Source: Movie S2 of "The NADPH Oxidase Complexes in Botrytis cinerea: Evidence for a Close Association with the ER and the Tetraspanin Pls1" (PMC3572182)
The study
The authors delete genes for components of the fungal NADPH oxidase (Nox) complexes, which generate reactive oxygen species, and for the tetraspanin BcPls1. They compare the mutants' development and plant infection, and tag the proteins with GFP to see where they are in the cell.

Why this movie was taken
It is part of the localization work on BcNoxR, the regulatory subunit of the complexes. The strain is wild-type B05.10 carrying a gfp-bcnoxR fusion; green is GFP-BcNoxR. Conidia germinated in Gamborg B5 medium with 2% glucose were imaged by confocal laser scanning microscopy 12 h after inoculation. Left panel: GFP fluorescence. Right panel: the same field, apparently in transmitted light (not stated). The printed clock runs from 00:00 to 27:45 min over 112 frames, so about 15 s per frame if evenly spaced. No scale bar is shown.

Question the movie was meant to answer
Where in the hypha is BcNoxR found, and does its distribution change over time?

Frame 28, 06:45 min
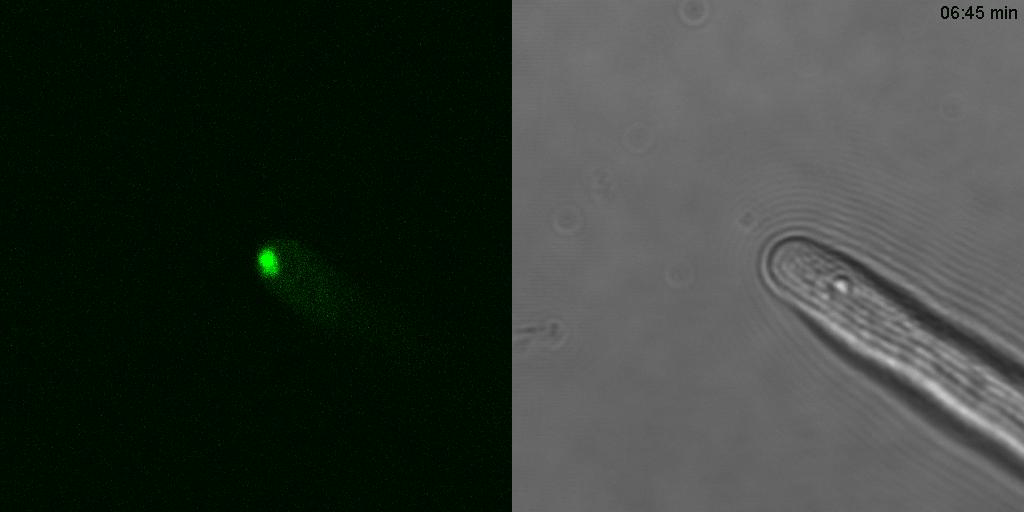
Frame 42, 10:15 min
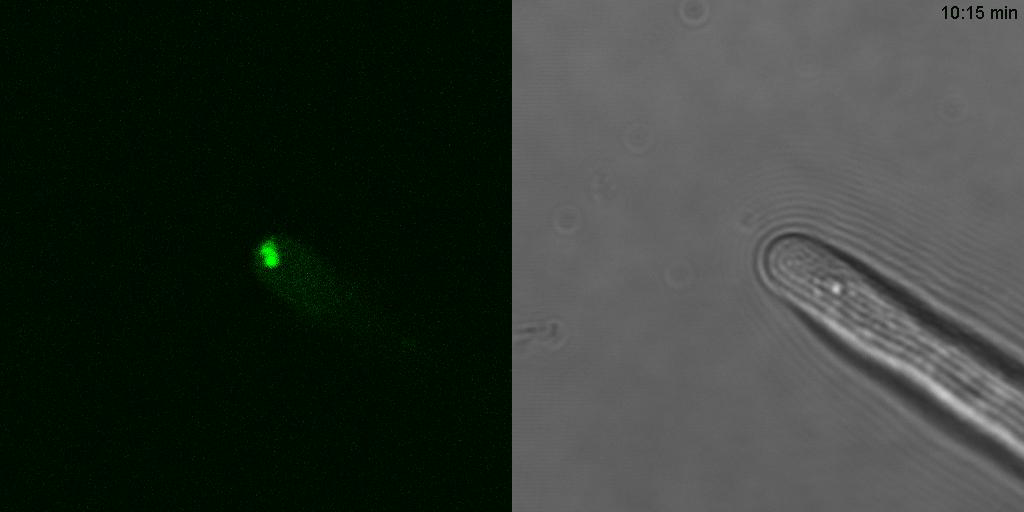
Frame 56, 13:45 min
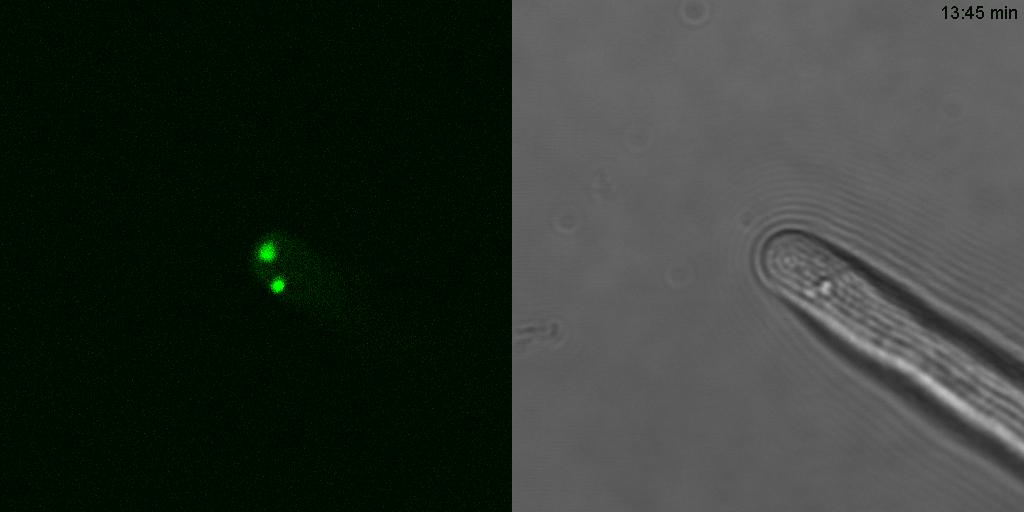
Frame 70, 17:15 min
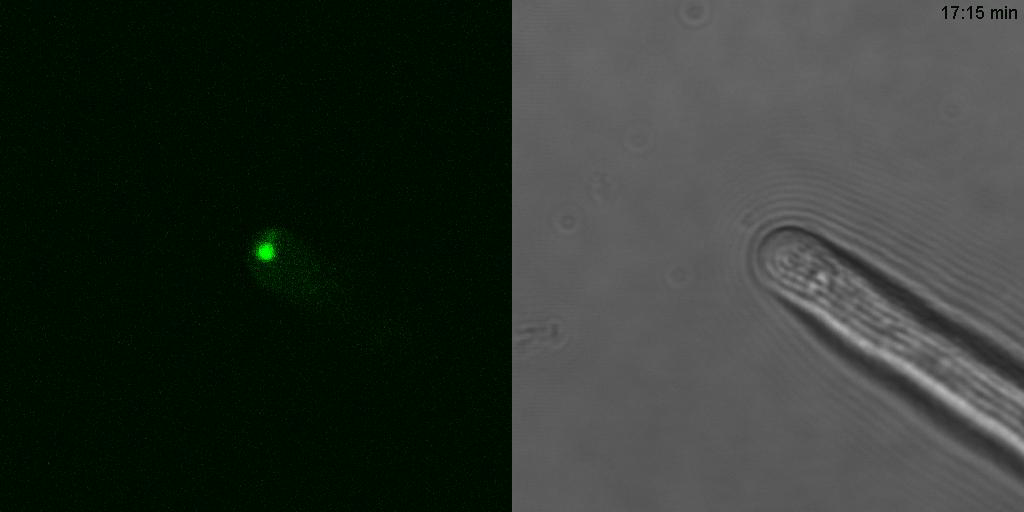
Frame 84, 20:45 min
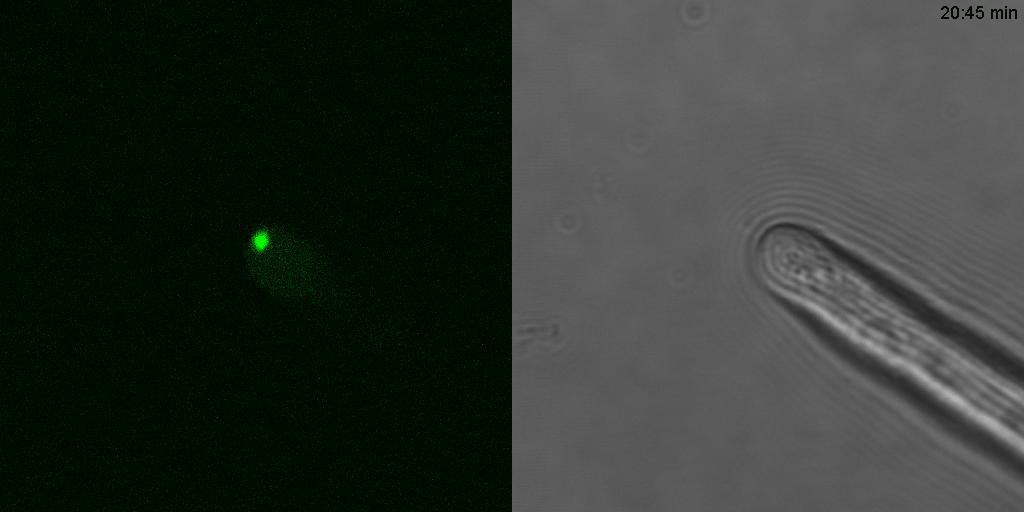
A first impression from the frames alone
A tethered pair of BcNoxR bodies that swings at the apex and stays resolvable for minutes. Seen: after arrivals, the cluster shows two touching lobes whose long axis lies across the dome at some times (frames 32, 98) and nearer the hyphal axis at others (frames 42, 102, 112). Large changes of angle occur within about a minute. The pair appears as a single compact body in between. Inference: two organelles or assemblies may dock without mixing and be turned by cytoskeletal forces at the tip. Simple vesicle delivery into one Spitzenkörper-like pool would be expected to give one body, and freely coalescing droplets would round up. Repeated fusion and fission is still possible.

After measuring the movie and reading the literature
Protein bodies pair and tumble at fungal tip
In one hypha of the grey mould fungus, bodies carrying the NADPH oxidase regulator BcNoxR came to the tip four times and in two of the four stayed beside the body already there as a tumbling pair for about four minutes or more; whether pairs later merge, separate or disperse cannot be told.

What cannot be settled comes first. Mixing between the two bodies and the force that turns them need photoconversion, z-stacks and cytoskeletal disruption; none exists here. The one available test of merging, whether light is conserved, went against it in two of three closures. Everything rests on one hypha and four arrivals.

What is seen: BcNoxR granules travel to the tip and meet a bright body already there. In two of four arrivals the two stay side by side for minutes. In frames 25-44, 20 of 20 frames, and in frames 97-112, 14 of 16, two bodies describe the cluster far better than one; none of 35 isolated granules reaches that level. A real valley between lobes shows in only 3 of 20 and 7 of 16 frames; elsewhere the partner is a shoulder, partly because the centre is saturated. The pair keeps a spacing near 10 pixels and turns 24-29 degrees per 15 s, more smoothly than shuffled angles (p = 0.005 twice). One lobe is often sharp and the other blurred, so it tilts in depth.

The pair is not continuous from frame 26 to 112. It looks single in frames 45-58 (0 of 14 pass) and 60-75 (0 of 16). After the first and third arrivals one spot forms within about a minute and within 30 s. A freely tumbling pair would rarely stay end-on so long, but slower or constrained turning could. When the second pair closes, light falls from 78 to 60 units, the level before the granule came; after the third, 100 falls to 77 and then 66, against 58 before. Only the first arrival keeps most of its light. Loss from the focal plane, detachment or dispersal is therefore somewhat more likely than merging. In frames 110-112 a pair closes and reopens at its old spacing, as tilt would do.

Turning by cytoskeletal forces is untested. By my estimate passive motion suffices, and the authors describe Brownian granules. The doublet at frame 91 follows a focus or settings jump and is not a split.

The paper reports granules adding material at the tip; Fig. 6C shows granules and an apical crescent. Its Methods mention no z-series. Movie S1 is too slow to test repetition. The nearest other work opened, on Botrytis vesicle crescents, follows a different protein. What is left as new is modest: lasting adhesion of BcNoxR bodies in two of four arrivals.

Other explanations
Fate of the pair (alternatives, summing to about 100%).
1. One partner leaves the focal plane, detaches or disperses: about 45%. For: flux returns to pre-arrival level after pair 2 and nearly so after arrival 3; no z-series. Against: arrival 1 keeps most light.
2. Late or variable coalescence: about 30%. For: single round spots after 3 of 4 arrivals; arrival 1 light budget; higher fitted peak after arrival 3 (405-475 against 226 and 282, extrapolated above saturation). Against: light lost in 2 of 3 closures; in frames 110-112 the pair closes and reopens at the old spacing within 30 s, fitting tilt.
3. Stable tether without mixing, seen end-on when single: about 20%. For: frames 110-112; near-constant spacing. Against: single stretches of 14 and 16 frames; a freely tumbling pair with the measured swing gives at most 9 (0 of 2507 runs reach 13). This is not decisive: slower turning (17.6 deg rms) gives 1.3% of runs of 13 or more, and a constrained pair could stay end-on.
4. One irregular vesicle pool (Spitzenkorper or crescent) changing outline: about 5%. For: apical crescent in Fig. 6C; Botrytis vesicle crescents. Against: discrete granules seen arriving.

Other rivals. Noise, saturation, drift or repeated frames as the whole cause: rejected (isolated granules, shuffled angles, drift up to about 1.6 px, no identical frames). Active cytoskeletal turning: cannot be tested, not required by the rate. GFP overexpression bodies: open; the vector is an oliC-type vector, though the fusion complements.

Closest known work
Nearest opened: PMC3572182 (source). Same movie; states that granules deliver material to the tip. New here: 2 of 4 arrivals give a minutes-long pair, its swing rate, and the light budget.
PMC12704382 (opened by keyword): apical secretory vesicles in Botrytis, chitin-synthase marker, as spheroid or crescent; same organism and place, other protein, no docked pair in passages read.
PMC3265482 (opened by keyword): Neurospora polarisome proteins move within the apex; no docked granules found.
PMC5611593 (opened by keyword): Botrytis Nox update; no BcNoxR granule dynamics found.
PMC5785021 (opened by keyword): Epichloe NoxR-RacA BiFC at fusion sites; no bodies followed.
Seen in search only, not opened: PMC5447010, PMC6702951. Satellite Spitzenkorper merging is recalled from memory, a lead only; search a check did not return a direct test.

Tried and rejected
My first draft favoured late merging at 60%; the light-budget test went against it in 2 of 3 closures and I lowered it to 30%. Fit noise, saturation and PSF elongation as sole cause of the doublet: rejected. Single spots give a false minor component often near 60-75 deg, so their angles were not used. Frame 90-91 as fission: rejected (focus or settings jump). Angular MSD: too short and aliased to separate tether from free diffusion. Scale from Fig. 6C: zoom differs, unreliable. The frame-59 light fit failed (52 clipped fit against 118 wings-only) and is not used; only one body was seeded at frame 14, so its sum is not used either.

